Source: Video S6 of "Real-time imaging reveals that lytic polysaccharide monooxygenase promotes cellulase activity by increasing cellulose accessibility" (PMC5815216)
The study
The authors use enzyme assays and high-speed atomic force microscopy (AFM) in liquid to study how a lytic polysaccharide monooxygenase (TrAA9A, from Trichoderma reesei) and a cellobiohydrolase I (TlCel7A, from T. longibrachiatum), alone and together, act on bacterial microcrystalline cellulose (BMCC) made by Gluconacetobacter xylinus.

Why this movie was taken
It follows cellulose ribbon in one field with both enzymes present. Native, never-dried BMCC lies on a poly-lysine-coated glass slide, imaged at room temperature. Single panel, AFM height channel: colour is height, from black (-40 nm) through brown to white (60 nm). There is no fluorescent marker and the enzymes are not labelled. Images are 256 x 256 pixels at a 10-Hz scan rate. The caption says about 6 h, played at about 1000 times actual speed; no clock is printed, and the exact frame interval and time of enzyme addition are uncertain. Scale bar 120 nm.

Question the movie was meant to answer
Does the appearance of the cellulose ribbon, including its height, width and surface, change during incubation with both enzymes, and if so how and when?

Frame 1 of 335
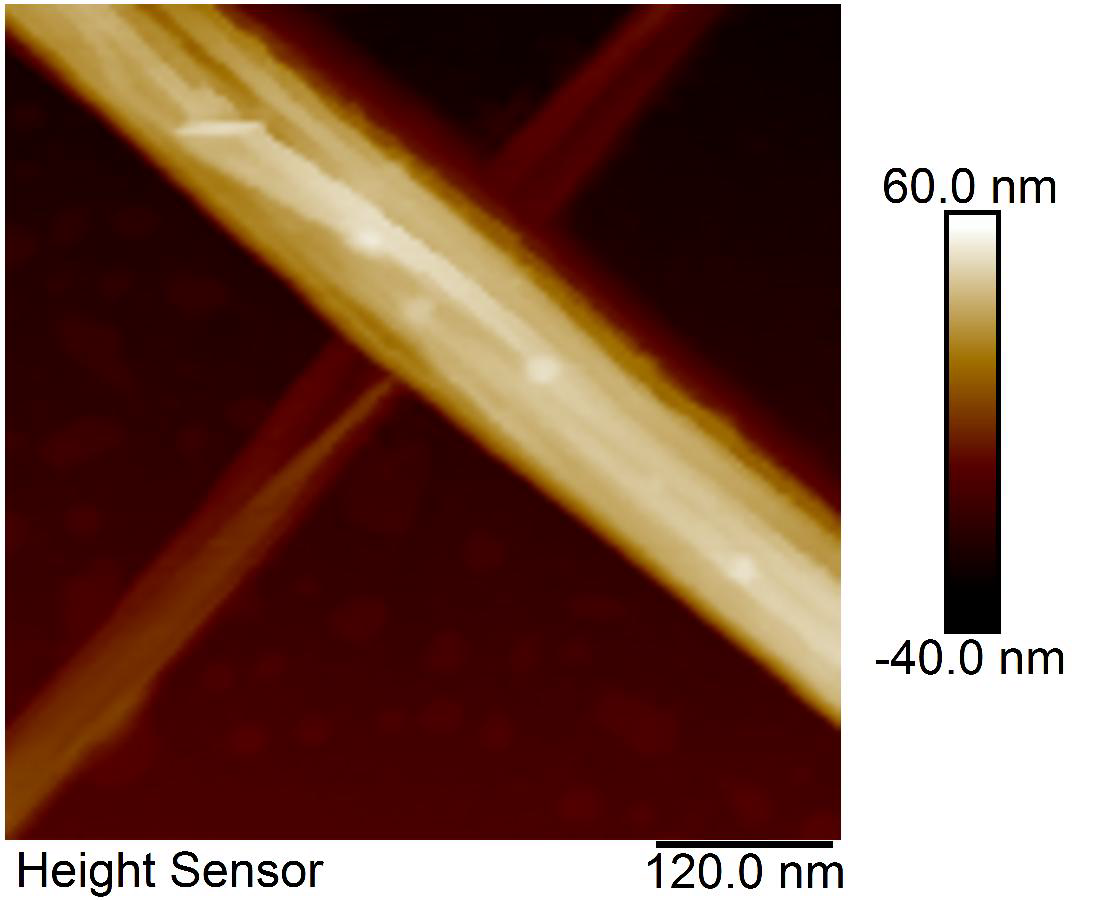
The subject is a bacterial cellulose ribbon, a bundle of crystalline microfibrils that *Gluconacetobacter xylinus* extrudes side by side and that hydrogen bonding and stacking hold together. Here a thick ribbon, roughly 100 nm wide (tip broadening included) and standing tens of nanometres above the glass, lies across a thinner one. Its surface carries lengthwise ridges and grooves, consistent with microfibrils still packed in parallel. The thinner ribbon has a raised strand that narrows toward the crossing, perhaps where it twists or a sub-bundle separates.

From other work, TlCel7A threads a single chain end into its tunnel and moves along, releasing cellobiose, so it is limited by accessible ends and by how tightly chains are packed. TrAA9A, a copper enzyme needing a reductant and an oxygen co-substrate, cleaves chains oxidatively within the crystal surface. Its cuts could create new ends and loosen the packing for the cellobiohydrolase. The experiment asks whether the two together thin, split or roughen the ribbon.

For now the thick ribbon is continuous, with fairly straight edges and no obvious breaks or fraying. Several small rounded bumps sit on it; they could be adsorbed protein, aggregates or cellulose irregularities, since nothing is labelled. Because the time of enzyme addition is uncertain, this is a starting reference, not proven untreated cellulose.

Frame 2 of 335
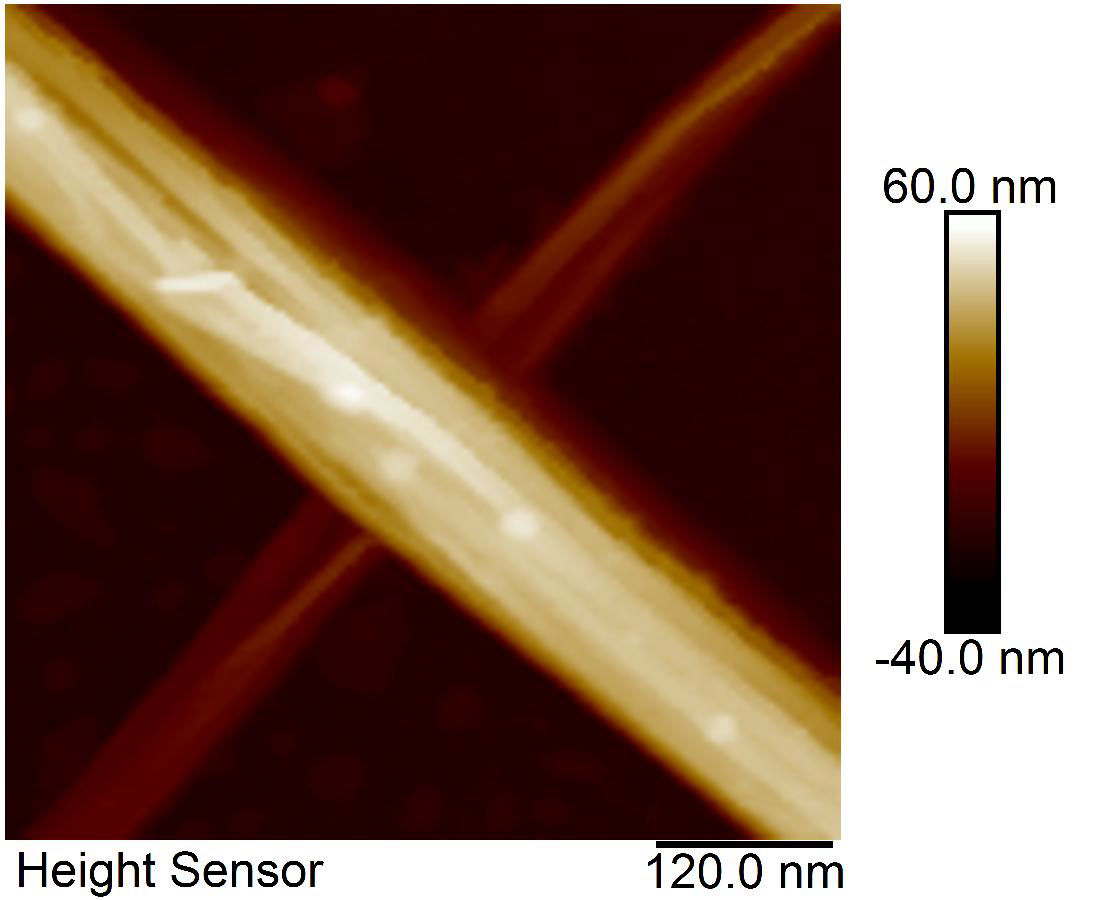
The cellulose ribbon shows no clear degradation yet. The whole field has drifted by about 100 nm, carrying both ribbons and their landmarks together. Allowing for that, the thick ribbon keeps its width, lengthwise ridges and continuous edges. Small height differences, including on the thinner ribbon, are not evidence of loss because the glass baseline also changed.

The bumps on the thick ribbon keep their spacing. In other work on bacterial cellulose, the related TrCel7A moves at about 3 nm per second when it runs, but runs average only about 40 nm and most bound molecules sit still for a minute or more before leaving (PMC8390518). An enzyme in steady motion would probably shift between scans, likely tens of seconds apart; one that is merely bound might not. The bumps could therefore be cellulose irregularities, aggregates or static protein, and two scans cannot separate these. A short raised piece lying across the top ridge also persists; it may be a loose microfibril end.

Drift reveals more of the thinner ribbon beyond the crossing, where two parallel strands flank a groove. This supports its being made of sub-bundles, with twisting still possible, rather than a newly made split.

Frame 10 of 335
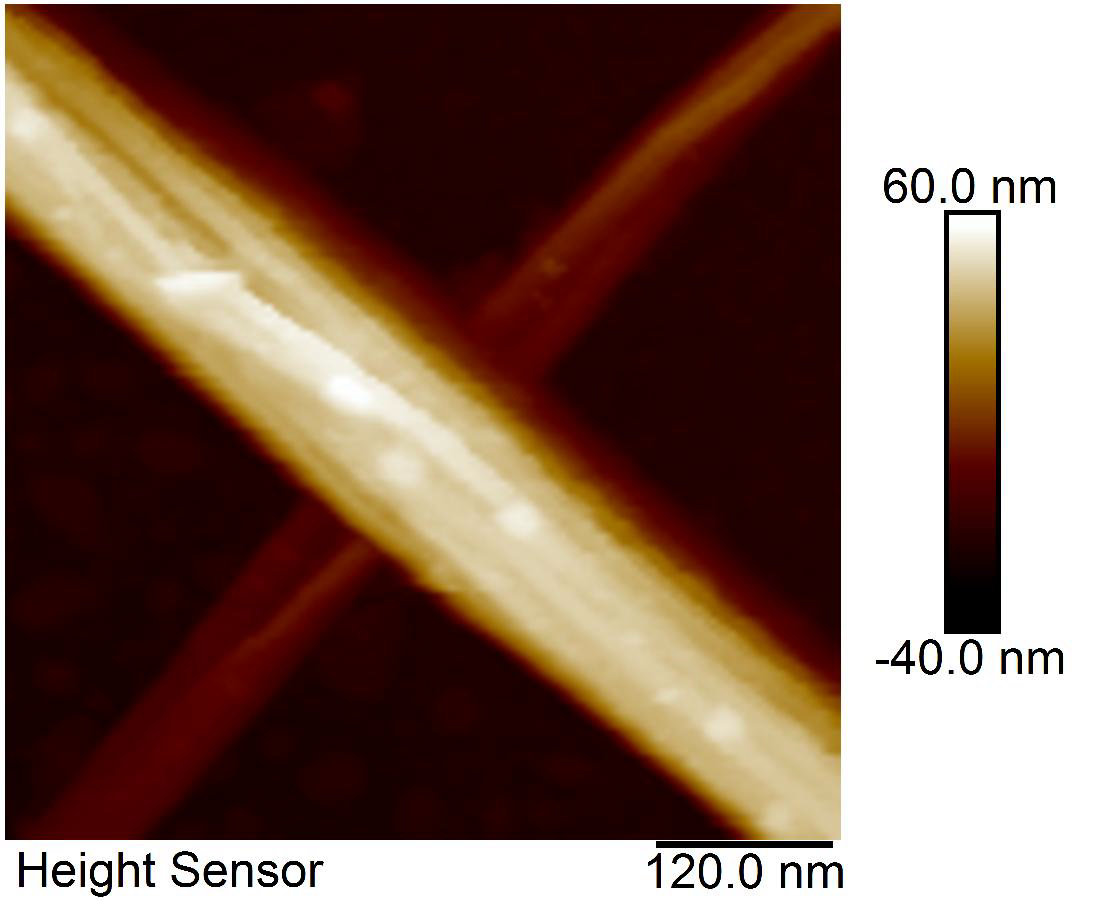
The ribbon has probably begun to collect small mobile particles, possibly enzyme, while its cellulose core shows no clear loss. Specks that were absent before now appear on the thick ribbon, shift or vanish between scans, and in this frame also sit on the thinner ribbon near the crossing. Such brief appearances fit protein that binds, moves and detaches faster than the scans can follow. Released fragments or contaminants pushed by the tip are alternatives, and the specks cannot be assigned to TlCel7A or TrAA9A.

The thick ribbon also gains a small projection on its edge beside the crossing, which then persists over several scans. It could be a lifted microfibril end or a lodged aggregate; one projection does not establish enzymatic fraying.

The older bumps stay in place, supporting their reading as fixed features. They and the crosswise piece look broader, but a blunter tip could explain that and the softened grooves. The ribbon remains continuous, without measurable thinning.

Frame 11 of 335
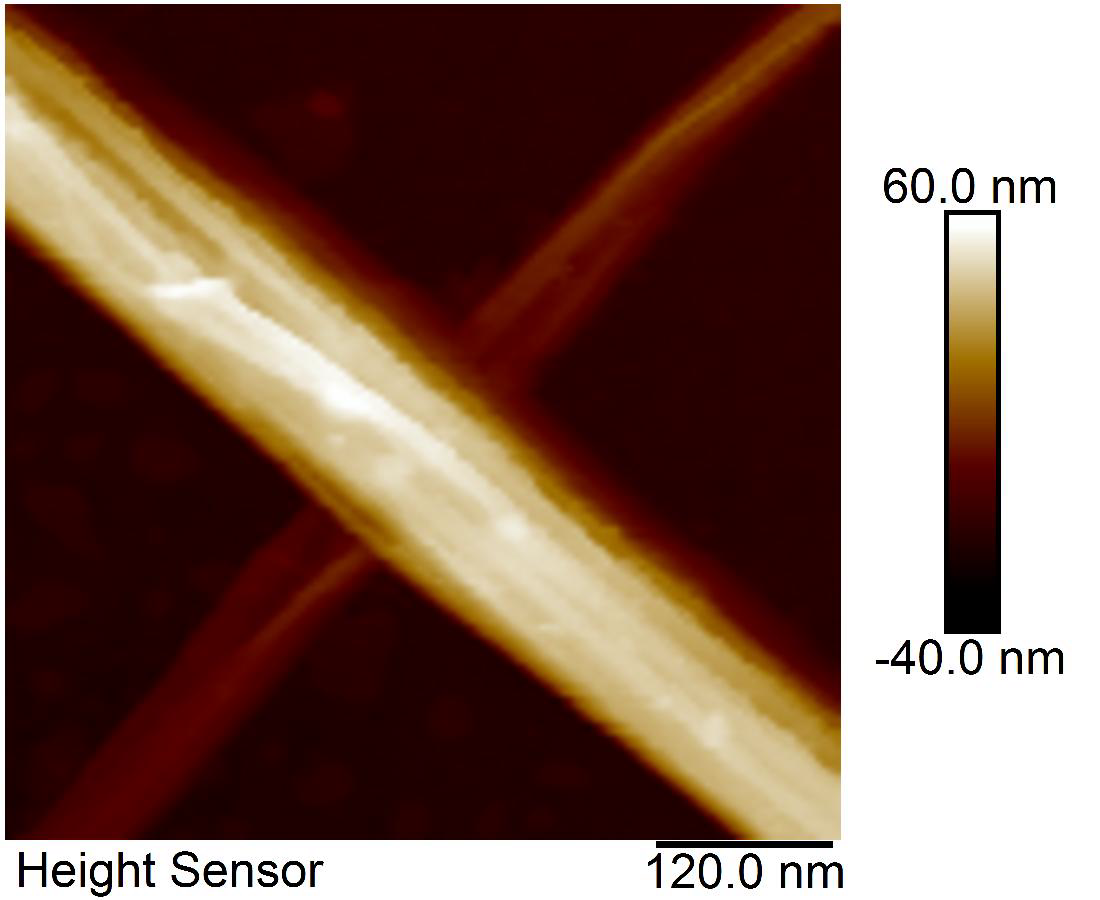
The cellulose ribbon has not visibly eroded; most of this change is probably a sharper tip. The bumps and crosswise piece shrink together while ridges and grooves crispen on both ribbons at once. Enzymes attacking chain ends would not be expected to trim every raised feature in step within one scan. This strengthens the earlier suspicion that tip blunting had broadened them.

With finer detail back, the thick ribbon again shows parallel microfibril bundles separated by grooves, and the thinner one its raised strand. Two of the old bumps now look irregular rather than smoothly round, so they may be small clusters or rough cellulose.

The edge projection beside the crossing is no longer distinct, which favours a lodged particle or loose end that can move, or a tip effect, over lasting fraying. Specks keep changing, with a new one near the central bumps, consistent with transient binding by unidentified material. The ribbon remains continuous, at about the same width.

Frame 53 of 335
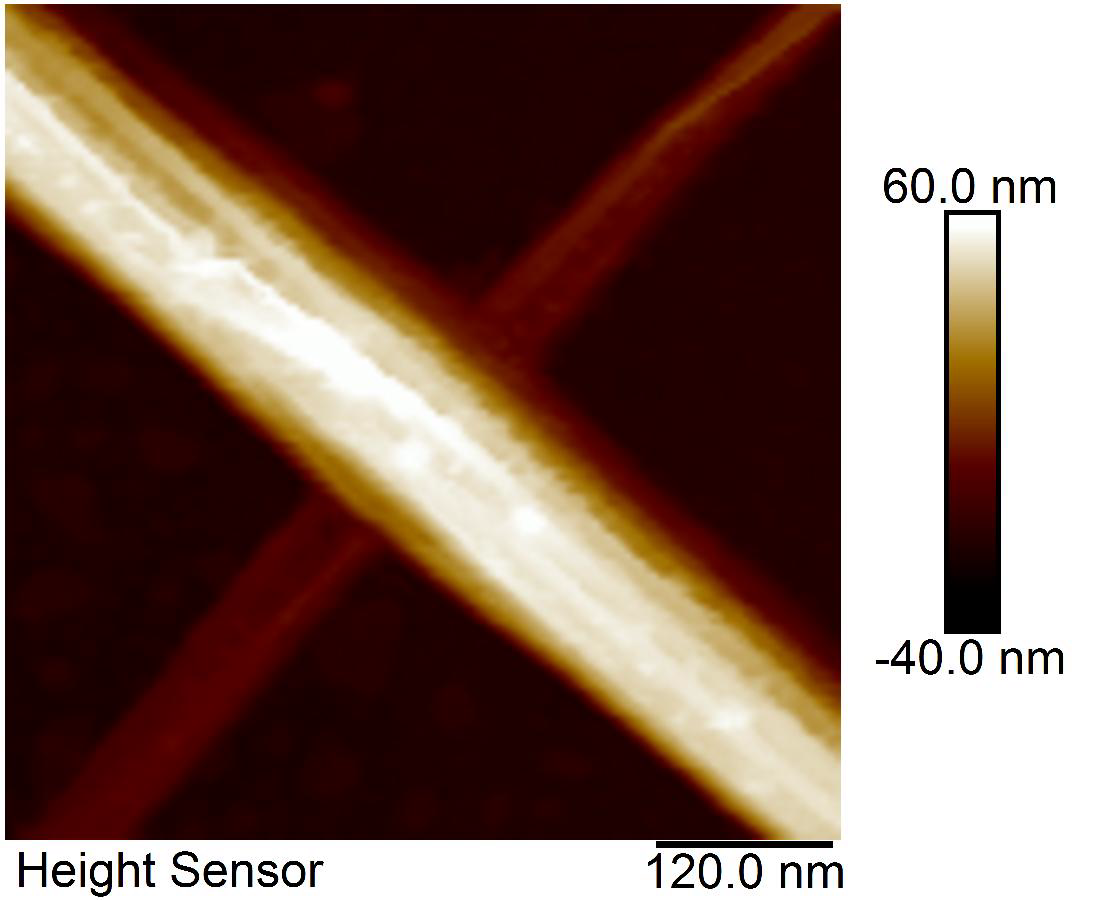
The thick cellulose ribbon is probably loosening or gaining adsorbed material at its surface, with no sign yet of net loss. Its top rises gradually, by what looks like several nanometres, while the glass and thinner ribbon do not rise with it, so a simple baseline shift is unlikely, although scan levelling or tip force could contribute. Swelling of microfibrils as their packing relaxes, or bound enzyme, would each fit; neither can be singled out. The ribbon's width stays about the same, arguing against splitting.

The surface also becomes more uneven: the upper flank turns finely jagged, and small specks gather on the crown away from the crossing, late in the interval. The crosswise piece changes from a compact bar into a thin, irregular remnant, supporting a loose microfibril end that is being moved or trimmed.

On one side of the crossing, the thinner ribbon's raised strand fades while the opposite strand stays distinct. Local digestion is possible, as is the strand settling. The main bumps persist and remain fixed to the ribbon.

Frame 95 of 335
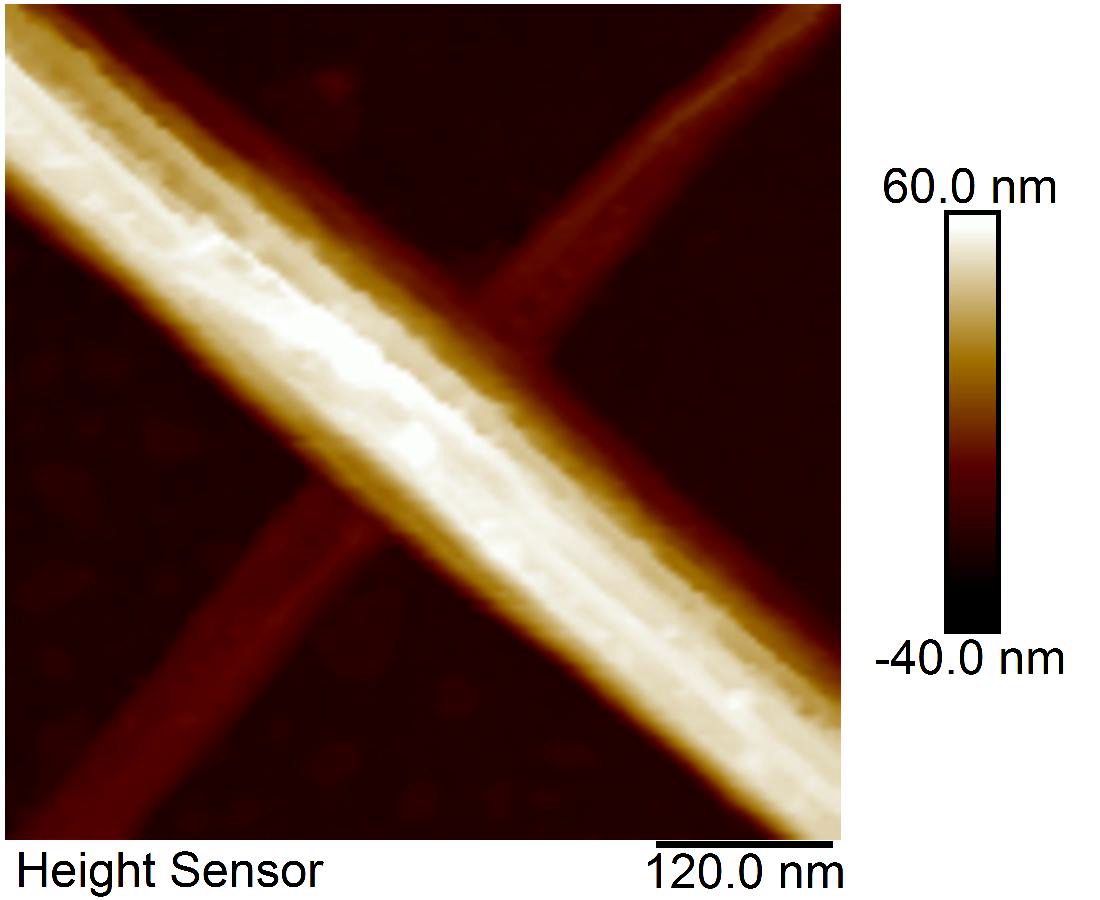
The thick ribbon's surface is being slowly rearranged while its core stays intact. The rounded bump just before the crossing spreads from roughly 20 to 30 nm across, mostly late in the interval, whereas its neighbour farther along loses its compact shape and blends into a low, lengthwise streak. These opposite changes are hard to blame on tip shape alone. They fit material collecting at one site, perhaps enzyme or loosened cellulose, while material at another is removed or redistributed along the microfibrils. The earlier reading of the bumps as fixed features therefore needs softening: their positions last, but their form does not.

The crosswise piece sinks further into an irregular crest, and the flank beside the crossing develops a small step where its raised strip narrows, possibly local peeling of surface microfibrils. The crown keeps its added height, without clear further swelling, although its highest parts now sit near the top of the height scale. Neither ribbon narrows by more than a few nanometres, but the taller strand of the thinner ribbon's two-stranded stretch continues to sink, by about 2 nm here and 4 to 5 nm since the second scan, which may be slow loss or settling. Any digestion of the thick ribbon is still superficial.

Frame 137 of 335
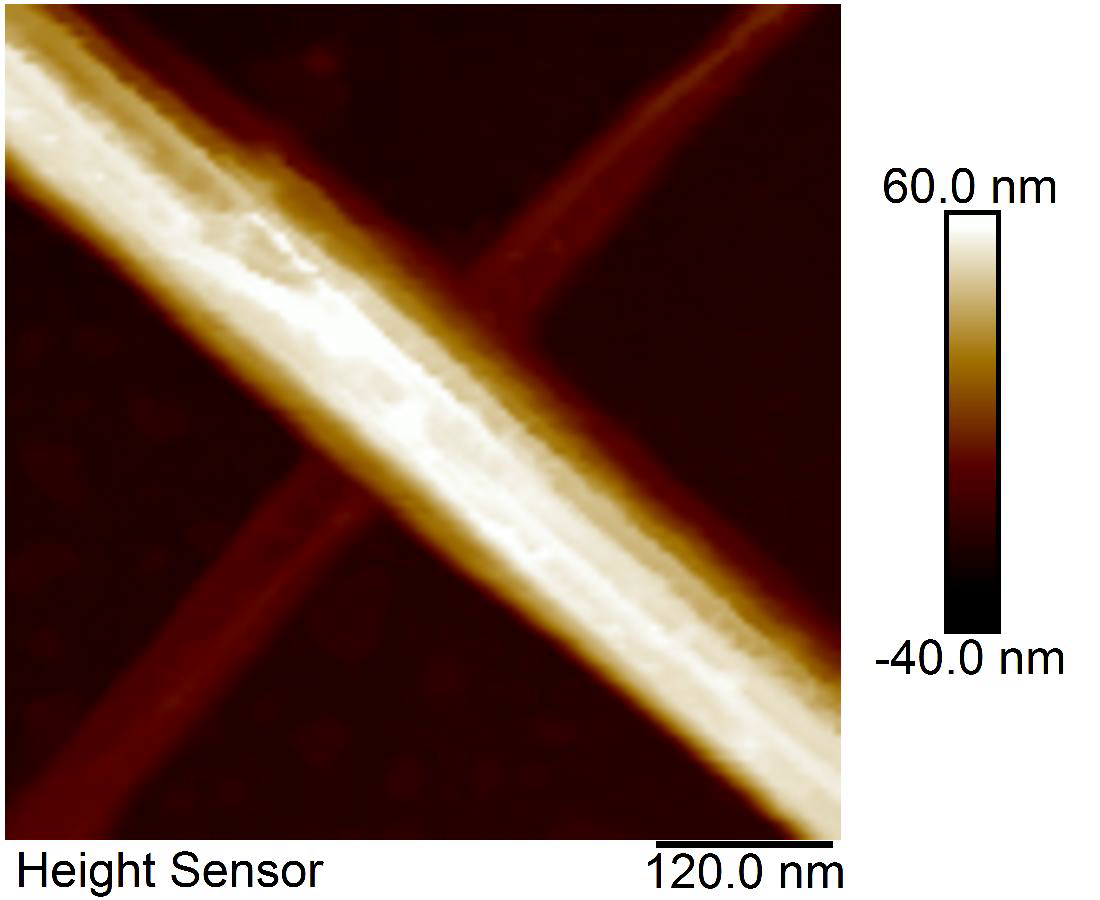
The thick ribbon's surface layer is now opening locally, the strongest sign so far that its microfibrils are coming apart. Where the crosswise piece used to lie, a shallow hollow forms in the crest. It begins as a faint dip, is distinct by about two-thirds of the interval and reaches roughly 50 nm long, with a thin strand along one side. Chains removed beside a surviving microfibril would look like this, but so would a lifted strand exposing a groove. Cuts by TrAA9A that open ends for TlCel7A are a plausible cause; tip force could help lift loosened cellulose.

On the adjacent flank, the step grows: the raised strip ends more abruptly, a small projection appears at the edge, and the flank beyond sits lower, supporting local peeling.

The rounded bump loses its outline and merges into a ragged crest beside another hollow, so its earlier spreading was not lasting accumulation. The ribbon remains continuous and about as wide, so damage is still confined to the surface.

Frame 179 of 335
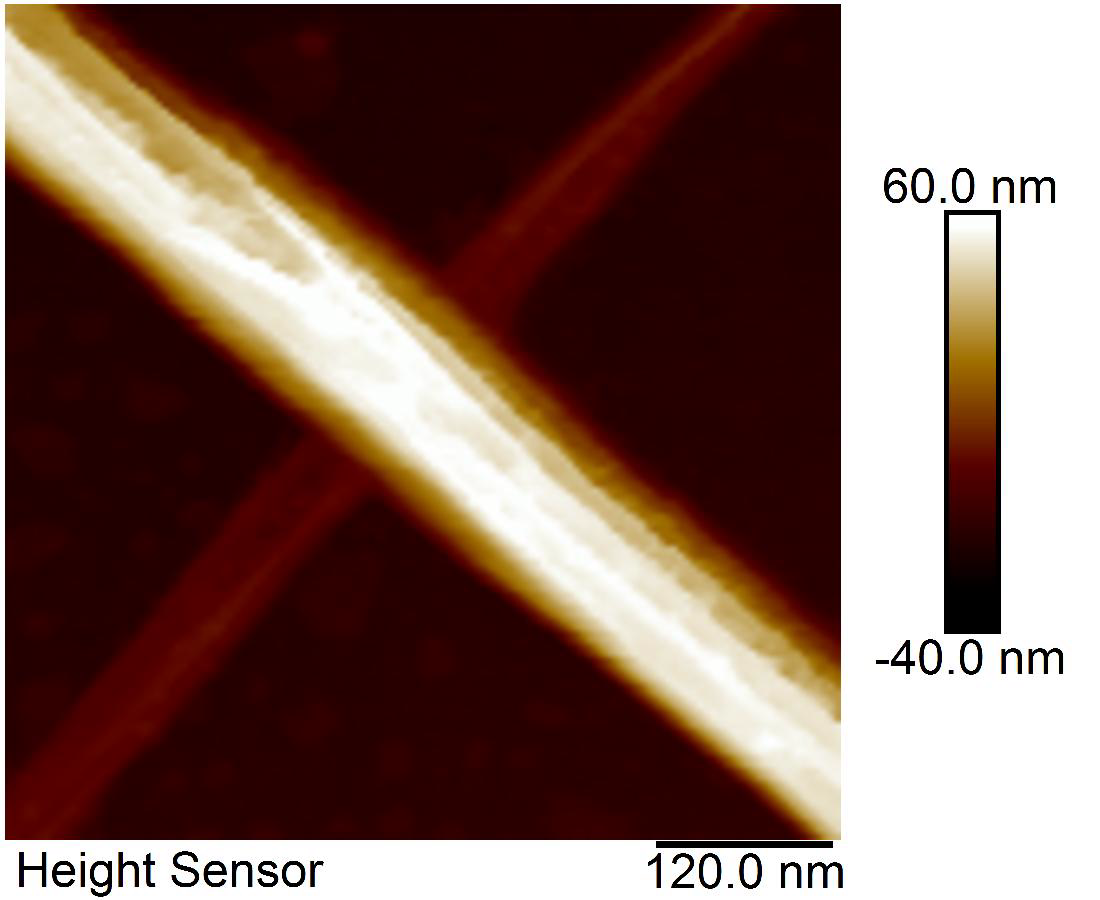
The thick ribbon is losing or shedding microfibrils lengthwise, and the damage now follows the bundle's own grain. The hollow in the crest and the groove farther from the crossing were separated by a bridge of cellulose. That bridge thins and disappears by about mid-interval, leaving one trough well over 100 nm long. Its pointed end creeps slightly toward the crossing, while the strand alongside persists. This growth makes a one-off strand lift less likely as the whole explanation. It fits TlCel7A removing chains along exposed microfibrils, with TrAA9A perhaps opening new starting points, though tip-assisted peeling remains possible.

The ribbon also begins to narrow, by about 10 nm overall. Most of this comes from the trough-side flank: its shoulder and edge projection largely vanish, the raised strip beyond the crossing narrows to a step, and late in the interval the flank's foot draws in by 7 to 9 nm within one scan. Peeling is probably spreading along this side, although a retreat so even along the ribbon could be partly a change on one side of the tip. The opposite flank stays smooth and retreats by only about 2 nm near its foot. The thinner ribbon's two-stranded stretch also slims by a few nanometres. The ribbon remains continuous.

